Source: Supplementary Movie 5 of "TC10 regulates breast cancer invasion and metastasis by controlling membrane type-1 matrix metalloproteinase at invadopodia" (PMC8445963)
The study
The authors examine TC10 at invadopodia, the actin-rich protrusions with which cancer cells degrade extracellular matrix, and use a FRET biosensor to follow where and when TC10 is active.

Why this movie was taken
Rat mammary adenocarcinoma MTLn3 cells were treated with siRNA against p190RhoGAP, a GTPase-activating protein; a companion movie shows control siRNA. The cells express the TC10 FRET biosensor and miRFP703-cortactin, a marker of the invadopodium core. Live widefield epifluorescence, 60x, one image every 10 s. Two panels show the same small region: left, greyscale, apparently cortactin; right, colour-coded, apparently the biosensor ratio (FRET/donor emission), where a higher ratio means more active TC10. The panels are not labelled, so this assignment is inferred. The colour bar runs from 1.0 (black/purple) to 1.92 (red). The printed clock is min:s from the start of imaging and runs from 05:02 to 10:03 here. Scale bar 1 µm.

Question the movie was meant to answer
How is TC10 activity distributed at and around an invadopodium, and how does it behave over time, when p190RhoGAP is depleted?

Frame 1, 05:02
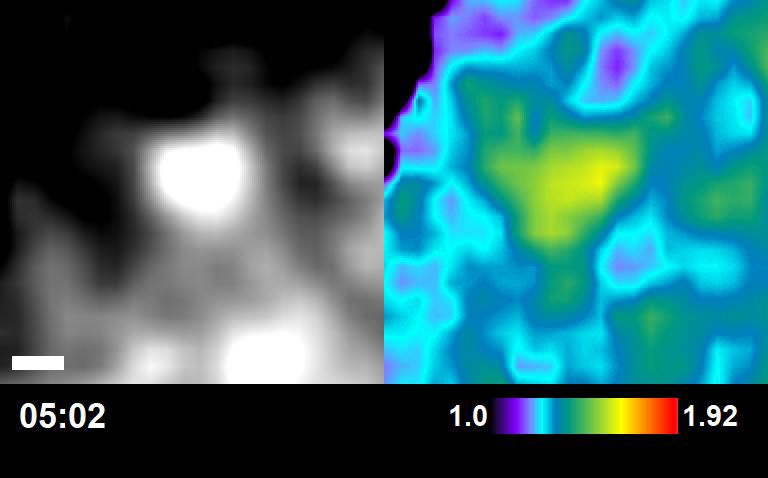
An invadopodium is a protrusion that a cancer cell pushes into the matrix. Its core is branched actin, stabilised by cortactin, and its membrane receives vesicles carrying matrix-degrading proteases such as MT1-MMP. TC10, a Cdc42-related GTPase, is known from other systems to bind the exocyst through Exo70 when GTP-loaded. GTP hydrolysis at the plasma membrane is thought to release that complex and help vesicles fuse. p190RhoGAP can accelerate this hydrolysis, so depleting it tests whether TC10 is normally switched off at the invadopodium. If it is, active TC10 should persist there.

Here the invadopodium already has a compact cortactin core, about 1.5–2 µm across, near the cell margin. TC10 is most active over this core: the ratio reaches roughly 1.6, against about 1.2–1.35 in most of the surrounding cell, and the active zone spreads somewhat beyond the cortactin spot. Its centre is not depressed, as might be expected if a GAP were turning TC10 off there. A second cortactin-rich structure deeper in the cell has only a modest ratio, so cortactin enrichment alone does not predict TC10 activity. One frame cannot show whether the activity is sustained or cycling, and attributing it to p190RhoGAP loss requires the control movie.

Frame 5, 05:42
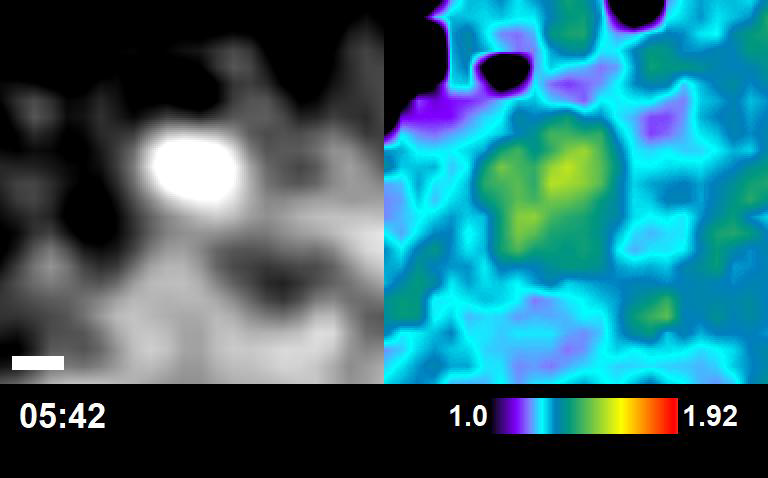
The invadopodium keeps TC10 active at its core over these 40 s. Cortactin stays concentrated in one compact spot, so the actin scaffold probably remains intact, and the highest ratio stays over or right beside it throughout. Within this zone the peak shifts by a fraction of a micrometre, and by 05:42 it has eased from about 1.6 to 1.5–1.55 and become patchier. That dip is too small and recent to call a switching-off.

Sustained activity fits slow GTP hydrolysis when p190RhoGAP is scarce, but a steady signal could also hide rapid turnover in which GEFs reload TC10 as fast as it is inactivated. The ratio reports only the balance.

The deeper cortactin-rich structure, in contrast, fades progressively and is gone as a distinct spot by 05:42, while its ratio stays modest. It may have been a transient actin assembly or a cortactin-bearing endosome, though it could have left focus. The lasting core is where TC10 activity concentrates.

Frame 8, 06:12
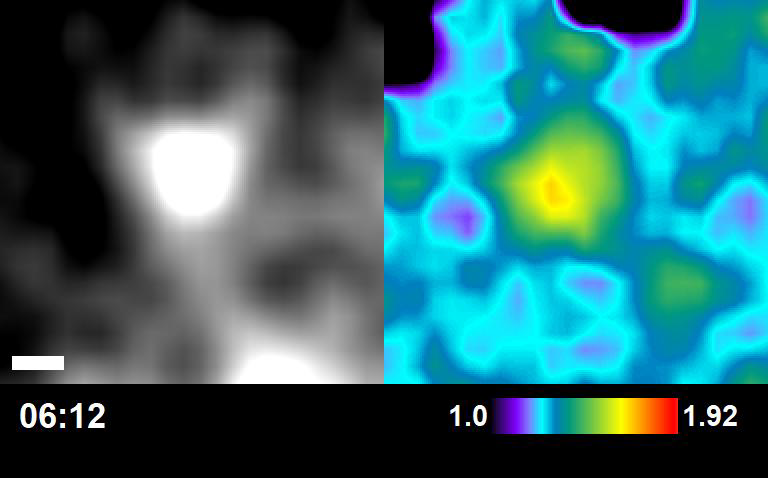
TC10 activity at the invadopodium recovers and then passes its earlier level, so the dip noted at 05:42 was a fluctuation and not a shutdown. The peak ratio climbs at each time point, from about 1.55 to about 1.7, and the patchy zone consolidates into one maximum within the cortactin core. The core itself widens a little, from about 1.7 to 2 µm, and tapers toward the cell interior, which could reflect some cortactin addition or a small focus change. It stays one compact structure, and its width peaks at 06:02 while TC10 activity is still rising, so the two do not simply track each other.

A rise means that, for now, active TC10 is being gained faster than it is lost. GEFs may be reloading it locally, or vesicles may be delivering already active TC10. Scarce p190RhoGAP would help either gain accumulate, but TC10 is clearly not locked at one level.

Cortactin also accumulates again deeper in the cell, so the earlier disappearance there was not necessarily permanent, though this may be a different structure or a focus shift. The ratio there stays at or below about 1.45, again showing that cortactin alone does not predict active TC10.

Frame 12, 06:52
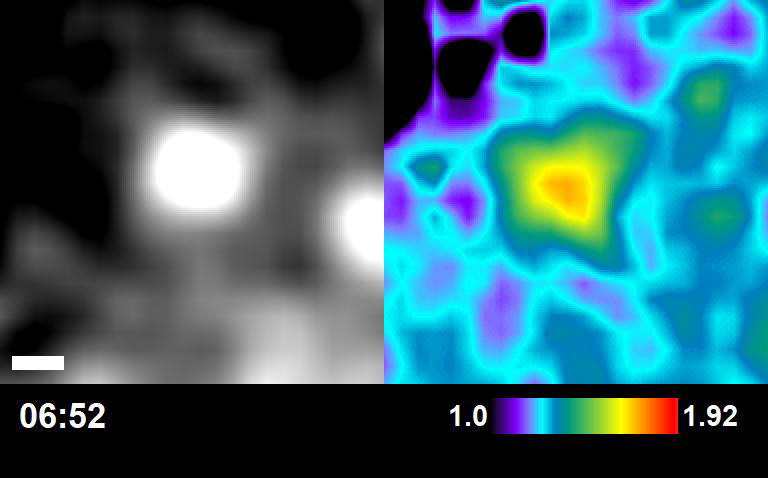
The invadopodium keeps a high pool of active TC10 at its core, with the balance between loading and GTP hydrolysis still fluctuating. The peak ratio eases to about 1.6 by 06:22, then climbs again to slightly over 1.7 at 06:52, while the cortactin core remains compact. The net gain since 06:12 is small, so this looks more like fluctuation around a high level than a continuing rise. The outline of the active zone varies from image to image, but its maximum stays within the core, as if TC10 loading or delivery were anchored there.

A second compact cortactin cluster appears about 3 µm away and intensifies over 30–40 s, while the deeper cortactin patch fades. The new cluster could be an invadopodium precursor or a cortactin-bearing endosome, or may have entered from outside the region; cortactin was already enriched on this side at 05:02. Its ratio averages only about 1.3 while cortactin brightens, so cortactin accumulation has not brought high TC10 activity with it. If it is a precursor, TC10 activation may require later maturation, which is still a guess.

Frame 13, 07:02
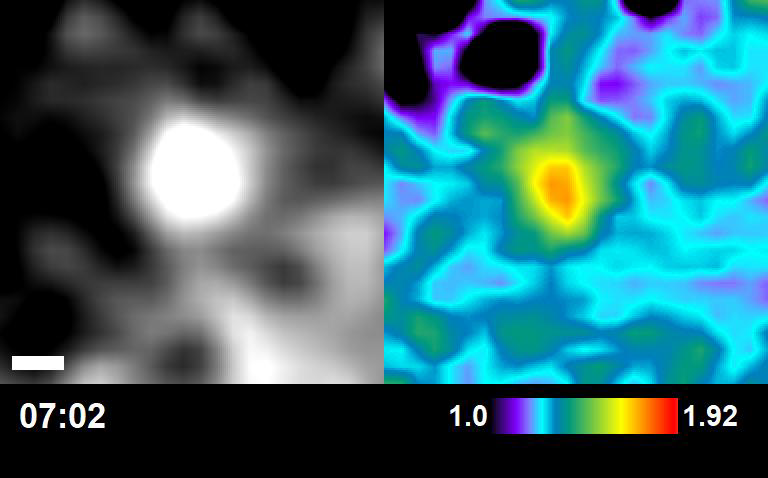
The invadopodium holds its active TC10 at the core: the peak ratio stays slightly above 1.7 over a compact cortactin spot that widens only slightly. The zone of moderate activity around it changes shape without shrinking. It draws in a little on one flank and sends weak extensions toward the cell margin, while the area above about 1.4 stays equivalent to a disc roughly 2.3–2.4 µm across. The pool of active TC10 around the core therefore looks steady over these 10 s, with gain and loss roughly balanced, and the changing outline probably reflects local fluctuation or noise at its dim edge.

The second cortactin cluster is lost as a compact spot within 10 s, leaving diffuse cortactin, while a cortactin-rich streak brightens deeper in the cell. This weakens my suggestion that it was an invadopodium precursor; a mobile cortactin-bearing endosome, or a structure that left the focal plane or region, now seems more likely. The ratio stays low at both sites, so high TC10 activity still marks only the persistent core.

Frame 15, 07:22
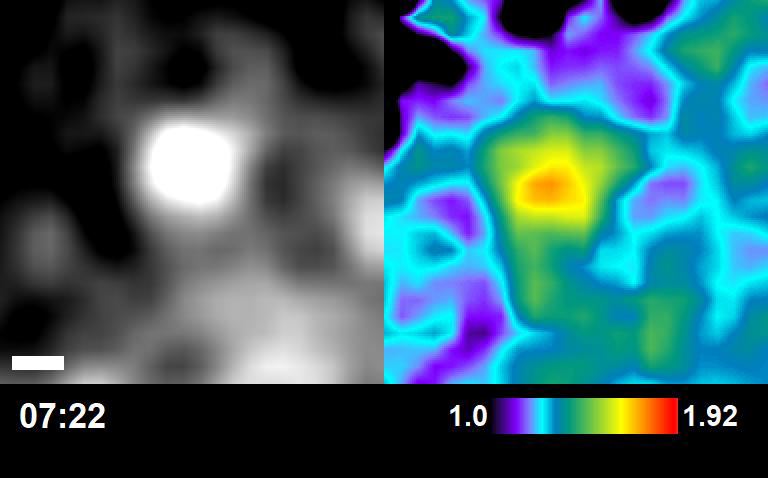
The invadopodium keeps its active TC10 pool anchored at the core while the surrounding moderately active zone expands. The peak ratio rises briefly to about 1.8 at 07:12, the highest so far, then returns to slightly above 1.7 by 07:22, so this was a short pulse and not a new steady level. Its maximum stays within the compact cortactin core, which shrinks only slightly.

By 07:22 the surround has broadened, and a tail with a ratio of about 1.4–1.45 runs some 2 µm into the cell from the core. Active TC10 could be spreading along the membrane before it is inactivated, or trafficking on vesicles to or from the invadopodium; one image cannot give the direction. Weak GAP activity would favour such spread, but that remains a guess.

Cortactin also brightens again about 3 µm to the side, near where the second cluster was lost, while the deeper streak becomes diffuse. The ratio at the lateral patch stays low, at about 1.2–1.3. Recurrence there makes a site of repeated cortactin assembly possible again, alongside a mobile endosome.

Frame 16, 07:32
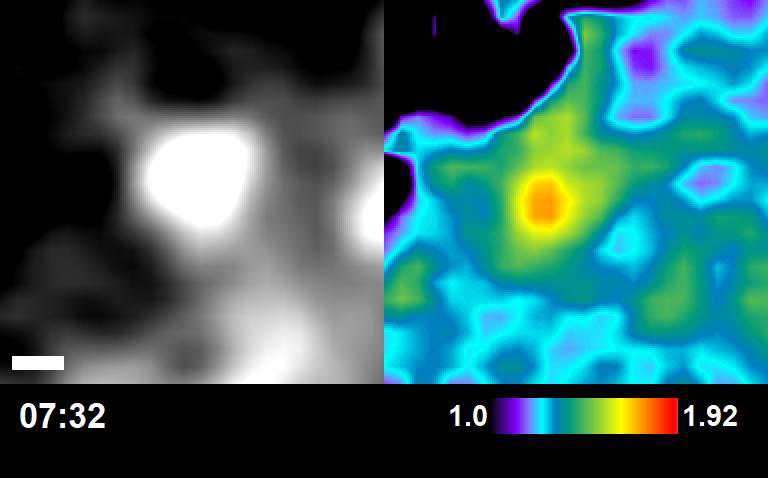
The invadopodium keeps TC10 active at its core while the active TC10 around it redistributes. The peak ratio stays near 1.7, tightened into a round spot toward the core's inner side, and the cortactin core broadens slightly and becomes less round. The inward tail seen at 07:22 is gone within 10 s, so it was not a stable route for spread or trafficking. A band with a ratio of about 1.45–1.5 now reaches from the core toward the cell margin instead. Active TC10 may be spreading briefly in different directions, but the dim, low-ratio margin beside this band has dropped out of the ratio image, so values there are less certain and retraction cannot be inferred.

About 3 µm to the side, cortactin brightens into a compact cluster again, and the deeper cortactin also intensifies. Repeated return to nearly the same place favours a recurring assembly site over a passing endosome. The ratio at the lateral cluster is only about 1.25–1.35, so cortactin accumulation there still comes without strong TC10 activation.

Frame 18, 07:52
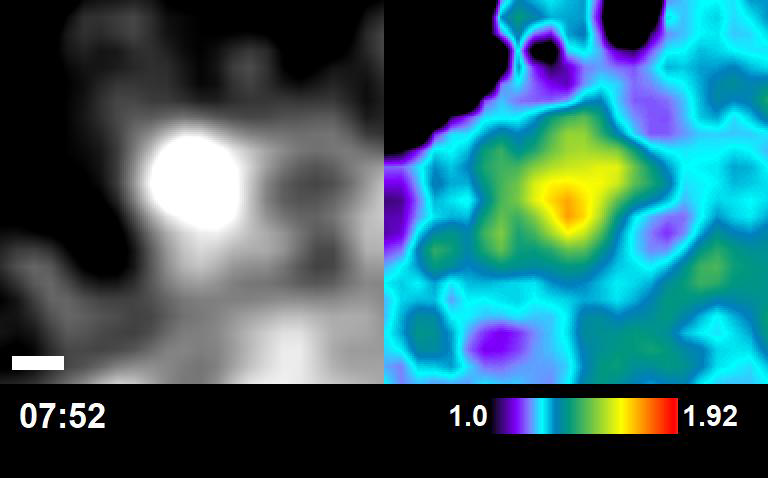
The invadopodium briefly enlarges its pool of highly active TC10, then partly loses it without losing the peak. At 07:42 the zone above about 1.55 widens to more than 2 µm, roughly matching the cortactin core, and a new arm with a ratio near 1.45–1.5 runs along the cell margin. By 07:52 the zone is back to about 1.7 µm and the arm has largely gone, with a maximum still near 1.7 inside the core. A burst of GEF loading or delivery of active TC10, followed by inactivation or removal, would explain this. Other GAPs, or p190RhoGAP left after knockdown, could still be working, so depletion need not abolish turnover.

The band that pointed outward toward the margin is also gone, leaving ratios of about 1.1–1.25 there. Like the inward tail, these extensions are transient, while activity at the core persists.

The cortactin core stays about 2.1–2.2 µm across throughout, so the active pool swells and shrinks over a scaffold of nearly constant size. The lateral cluster disappears again by 07:52, and the deeper patch, brightest at 07:42, dims. Repeated assembly remains possible laterally, but the cluster sits at the region's edge and could simply move in and out.

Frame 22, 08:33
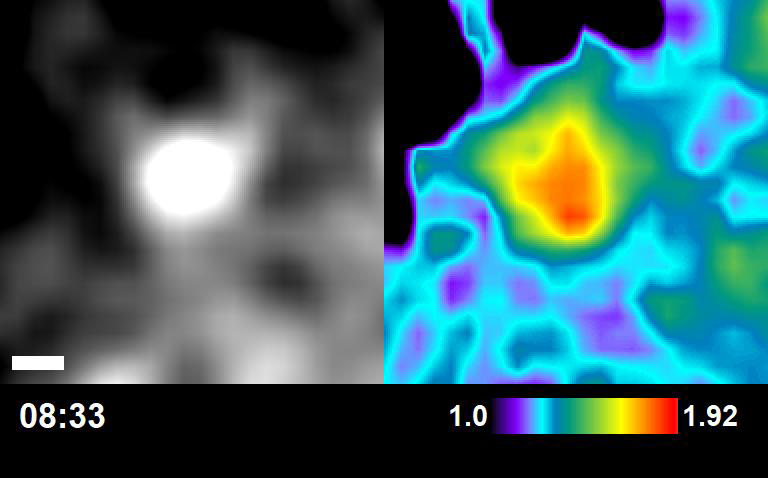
The invadopodium goes through a shallow lull in TC10 activity and then a fast gain, matching its highest peak so far over its broadest area so far. The peak ratio slips from about 1.7 to 1.65 by 08:13, jumps to about 1.8 within 10 s, and is still there at 08:33. The earlier rise to this level, at 07:12, lasted one image, whereas this one lasts at least two, and the zone above about 1.6 grows to roughly 2 µm, covering most of the core and reaching slightly past its inner edge.

A gain this abrupt suggests a pulse of GEF loading or arrival of active TC10; slower hydrolysis without p190RhoGAP could help the gain persist, but the control is needed to show that. Low-ratio membrane of about 1.1–1.25 lies beside the active zone, so activation is local, not cell-wide.

The cortactin core stays compact, at most flattening slightly, so TC10 is pulsing on a stable scaffold. A deeper cortactin cluster peaks at 08:23 with a ratio of only about 1.4, while a small patch elsewhere reaches about 1.55 for one image without a cortactin cluster, so neither brief cortactin nor brief TC10 activity reproduces the lasting pairing at the core.

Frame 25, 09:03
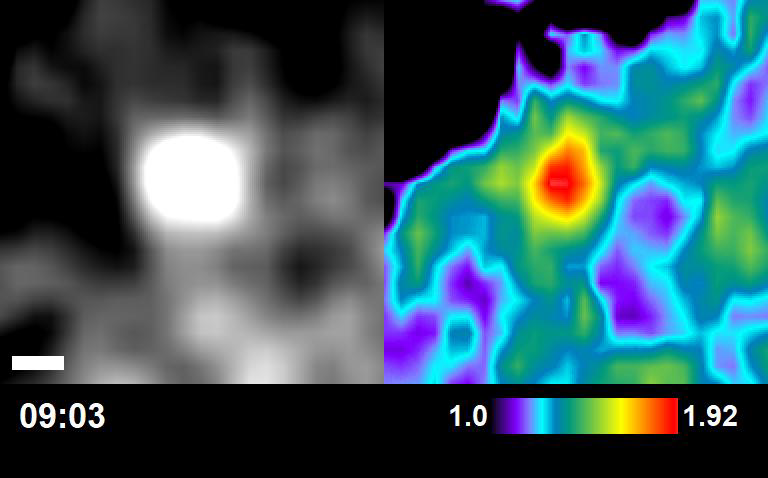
The invadopodium pushes TC10 activity at its core to the highest level so far while the active zone around it contracts. The peak ratio rises from about 1.8 to over 1.85 by 08:43, then reaches the top of the scale (about 1.9) at 08:53 and 09:03, so the true maximum may be higher. The maximum sits at the core's inner edge at 08:43, moves almost to the core's centre by 08:53 and stays close to it at 09:03. An arm along the cell margin at 08:53 fades within 10 s, like earlier extensions, and the zone above about 1.6 narrows from roughly 2 to 1.5 µm.

The surge that began near 08:23 has thus outlasted the previous pulses. GEF loading or delivery probably outpaces hydrolysis at the core, while active TC10 on its flanks is inactivated or removed; inward redistribution is also possible. Slow hydrolysis with little p190RhoGAP fits the sustained core signal, but the control must test that.

The cortactin core narrows, then widens to about 2 µm, within its earlier range. Deeper cortactin clusters stay near 1.3–1.45, and ratios of 1.05–1.15 lie about 1 µm from the core, so activation remains local.

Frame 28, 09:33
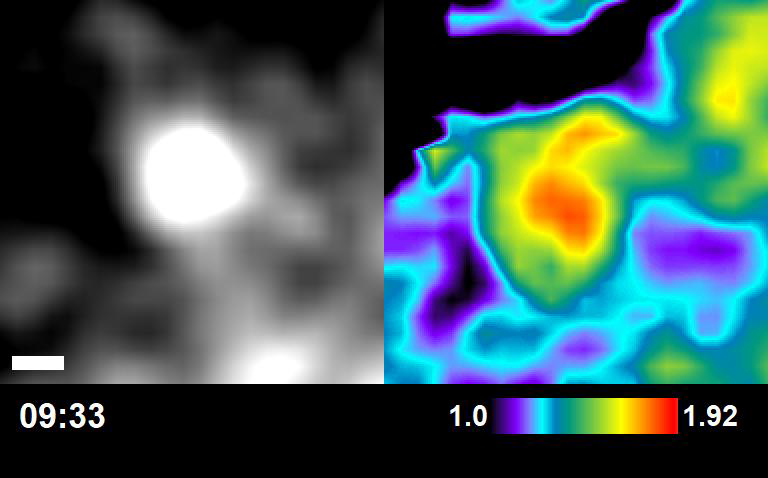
The invadopodium holds TC10 activity near its ceiling for another 20 s, then loses part of it and spreads the rest. The peak ratio stays at about 1.9 through 09:23 while the zone above 1.6 rounds out from about 1.5 to 2 µm. By 09:33 that zone is slightly over 2 µm, but the peak has dropped to about 1.8, and activity divides into a main lobe at the core's inner side and a weaker one (about 1.7) at its outer edge.

Broadening before the fall fits active TC10 spreading from its loading or delivery site, with inactivation or removal then overtaking supply. Some turnover therefore remains despite p190RhoGAP depletion, probably through other GAPs or residual protein. The core's middle, at about 1.62–1.65, is only shallowly lower than the lobes and is seen once, so it is not yet central inactivation.

The cortactin core stays compact at about 2 µm, so its scaffold has not collapsed. A patch over 3 µm away reaches about 1.65 without a cortactin core, qualifying my claim that high activity marks only the core, though it lies in dim cytoplasm where the ratio is less certain.

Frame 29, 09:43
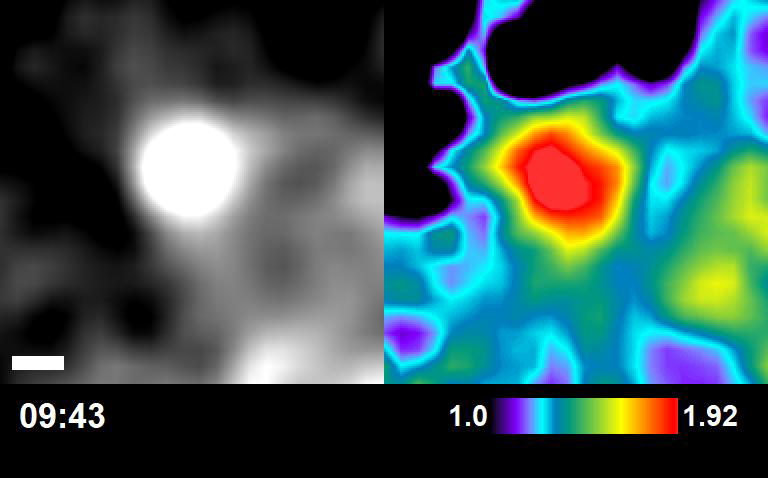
The invadopodium reloads its core with active TC10 within 10 s, to the highest level seen so far. The peak ratio jumps from about 1.8 to the top of the scale (1.92 or above) over an area roughly 1.2 µm across, so the true maximum is hidden. The two lobes merge into one maximum near the middle of the cortactin core. The fall at 09:33 was thus a brief dip within the surge, and the gap between lobes was not lasting central inactivation.

The surround does not pay for this gain. Within 1 µm of the core the mean ratio hardly changes, falling from about 1.55 at the core's edge to 1.3 further out in both images, and the cytoplasm 1.5–3 µm away rises slightly. Local GEF loading, or delivery of active TC10 from outside this plane, therefore explains the jump better than inward redistribution of nearby active TC10. Scarce p190RhoGAP may help the core gain accumulate.

Cortactin stays compact, about 2 µm across and slightly rounder, so the scaffold again changes far less than TC10 activity. The distant patch noted at 09:33 falls to about 1.35, while another, over 3 µm away and deeper, reaches about 1.6 without a cortactin core; neither site matches the invadopodium's persistence.

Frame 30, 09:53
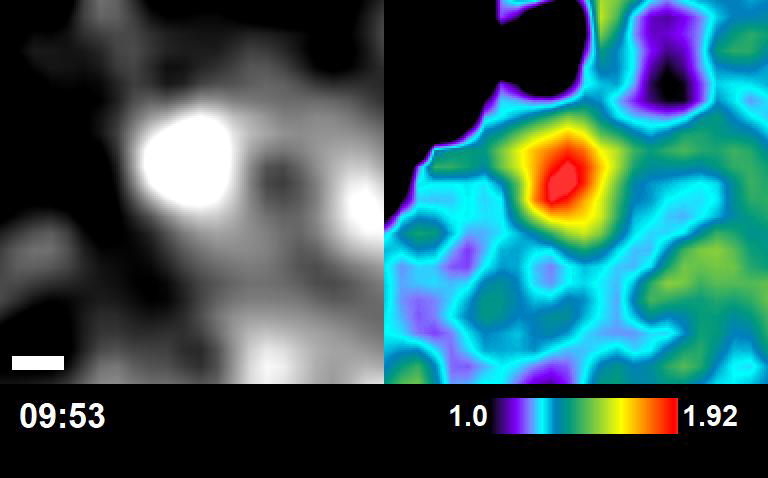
The invadopodium sheds much of its highly active TC10 but keeps a narrow, very active centre. The area at the top of the scale shrinks within 10 s from about 1.2 µm across to roughly 0.5 by 0.8 µm, still inside the cortactin core, and the zone above 1.6 contracts from about 2.5 to 1.6–2 µm. Tissue-side spread does not replace the loss: the inward surround also falls, from about 1.3–1.35 to 1.2–1.25. Inactivation or removal therefore probably outpaces supply at the flanks, which argues against simple outward spread and again shows that TC10 turns over despite p190RhoGAP depletion. Continued loading or delivery probably sustains the centre.

The cortactin core is slightly less round but still about 1.8 µm across, so the scaffold has not disassembled.

A cortactin cluster brightens again over 3 µm to the side while the ratio there falls from about 1.5 to 1.35–1.4. This recurrence supports a repeated assembly site, though movement into the region remains possible, and once more separates cortactin accumulation from TC10 activation.

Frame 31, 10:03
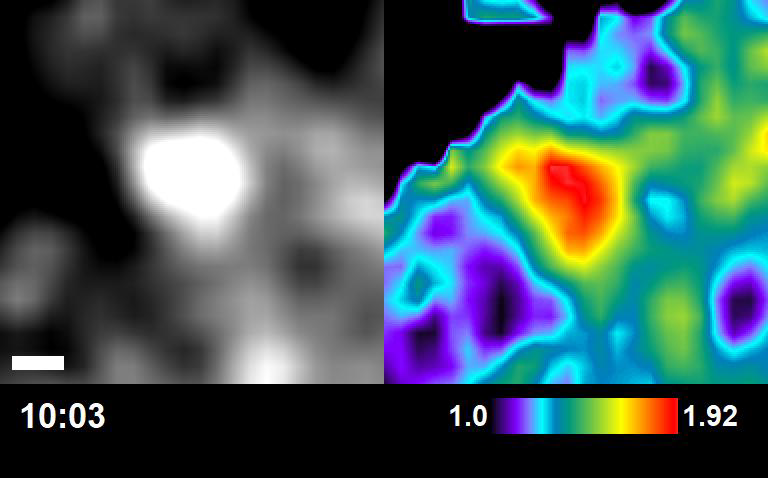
The invadopodium re-expands its active TC10 pool within 10 s, so the contraction at 09:53 was another fluctuation and not the start of shutdown. The peak stays near 1.9 and the zone above about 1.6 widens to roughly 1.9 by 2.7 µm, with arms toward the cell margin and inward. The inward arm follows a small extension of the cortactin core, which remains compact at about 2 µm. Renewed loading or delivery, or brief spread from the core, could each explain this. The inner surround also rises to about 1.3–1.35, while dim cytoplasm on the other flank falls to about 1.05–1.1, so activation is still local.

The lateral cortactin cluster disperses again as the ratio there rises to about 1.45–1.55, keeping cortactin and TC10 activity uncoupled.

Over these five minutes, TC10 activity stays concentrated at the core, fluctuates, and climbs overall from about 1.6 to 1.9 at its peak, without lasting central depletion. The cytoplasm 1–2 µm away averages about 1.3 at the start and end, so the climb belongs to the core. In the companion control siRNA cell a cortactin core persists with essentially no extra TC10 activity over it. The contrast fits loss of a GAP acting at the invadopodium, though it compares one cell with one cell.

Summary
An invadopodium carries matrix-degrading proteases on a protrusion built around actin and cortactin. In neuronal cells, active TC10 binds the exocyst through Exo70, and GTP hydrolysis near the plasma membrane is thought to release Exo70 and help vesicles fuse; p190RhoGAP stimulates that hydrolysis (PMC3817099). Here, with p190RhoGAP depleted, one cortactin core about 2 µm across persists for all five minutes, and TC10 stays most active over it. The peak ratio is about 1.6 at 05:02, dips by 05:42, and fluctuates mostly between 1.6 and 1.75 from 06:12 to 08:13, with one brief pulse to 1.8 at 07:12. A surge then takes it to about 1.9 by 08:53. It dips to about 1.8 at 09:33, reaches the scale limit over a broad area at 09:43, narrows at 09:53 and re-expands at 10:03. Arms of moderate activity come and go within 10–20 s. TC10 therefore probably still turns over, with local GEF loading or delivery balanced by residual or other GAPs and by removal. Other cortactin clusters appear and fade without matching, persistent TC10 activity.

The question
With p190RhoGAP depleted, TC10 activity is concentrated at the invadopodium core, spills irregularly around it, and fluctuates over tens of seconds without lasting central loss. The frames at 05:02, 06:52, 07:52 and 10:03 show the central maximum; 09:33 shows a brief two-lobed state. The core ratio averages about 0.3 above the cytoplasm 1–2 µm away. In the companion control siRNA movie a cortactin core also persists for ten minutes, but its mean ratio is about 1.07, with about 1.07 on its flanks and 1.06 at 1–2 µm, so there is no focus of TC10 activity and no consistent central dip either. That contrast supports p190RhoGAP normally preventing active TC10 from accumulating at the core, but it rests on one cell each, shown on very different scales (1.0–1.12 against 1.0–1.92), so many invadopodia are needed. p190RhoGAP also restrains RhoA, RhoC and Rac1 (PMC6523970), so an indirect effect remains possible. The late rise is not a uniform ratio drift, because the surround stays near 1.3 while the core mean rises from about 1.5 to 1.7. Sampling every 10 s misses faster cycles, and the scale limit hides the highest peaks. The panel assignment is inferred.

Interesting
First, TC10 activity changes over a core of nearly constant size (07:42–07:52, 09:33–09:43), and lateral cortactin clusters lack comparable activity (06:52). Away from the core, cortactin and the ratio are only weakly related. TC10 may act on trafficking more than on scaffold upkeep. I am fairly confident of the weak coupling, less of its meaning, because the core is saturated in the display. Test: unsaturated cortactin imaging, and acute TC10 activation or inhibition.

Second, the active zone is displaced from the cortactin core by about 0.35 µm in nearly the same direction throughout. A fixed offset is what channel misalignment would give, so it is weak evidence that vesicles or a GEF supply TC10 from one side. The occasional larger excursions, to the core's inner edge (08:43) and back to its centre (08:53), are better candidates for real movement of the loading site. Confidence is low. Test: bead registration, with TIRF imaging of Exo70 or MT1-MMP vesicles.

Third, the core gains active TC10 without a matching loss around it: between 09:33 and 09:43 the core jumps while the mean surround hardly changes. This favours local loading or delivery over inward redistribution. Confidence is low to moderate, because the ratio reports the active fraction and not the amount, and scatter in the surround roughly doubles late in the movie, as dimming biosensor would cause; the isolated low and high patches then should not be read as biology. Test: bleach-corrected donor and FRET intensities, a GTP-binding-deficient biosensor, and photoactivatable TC10.

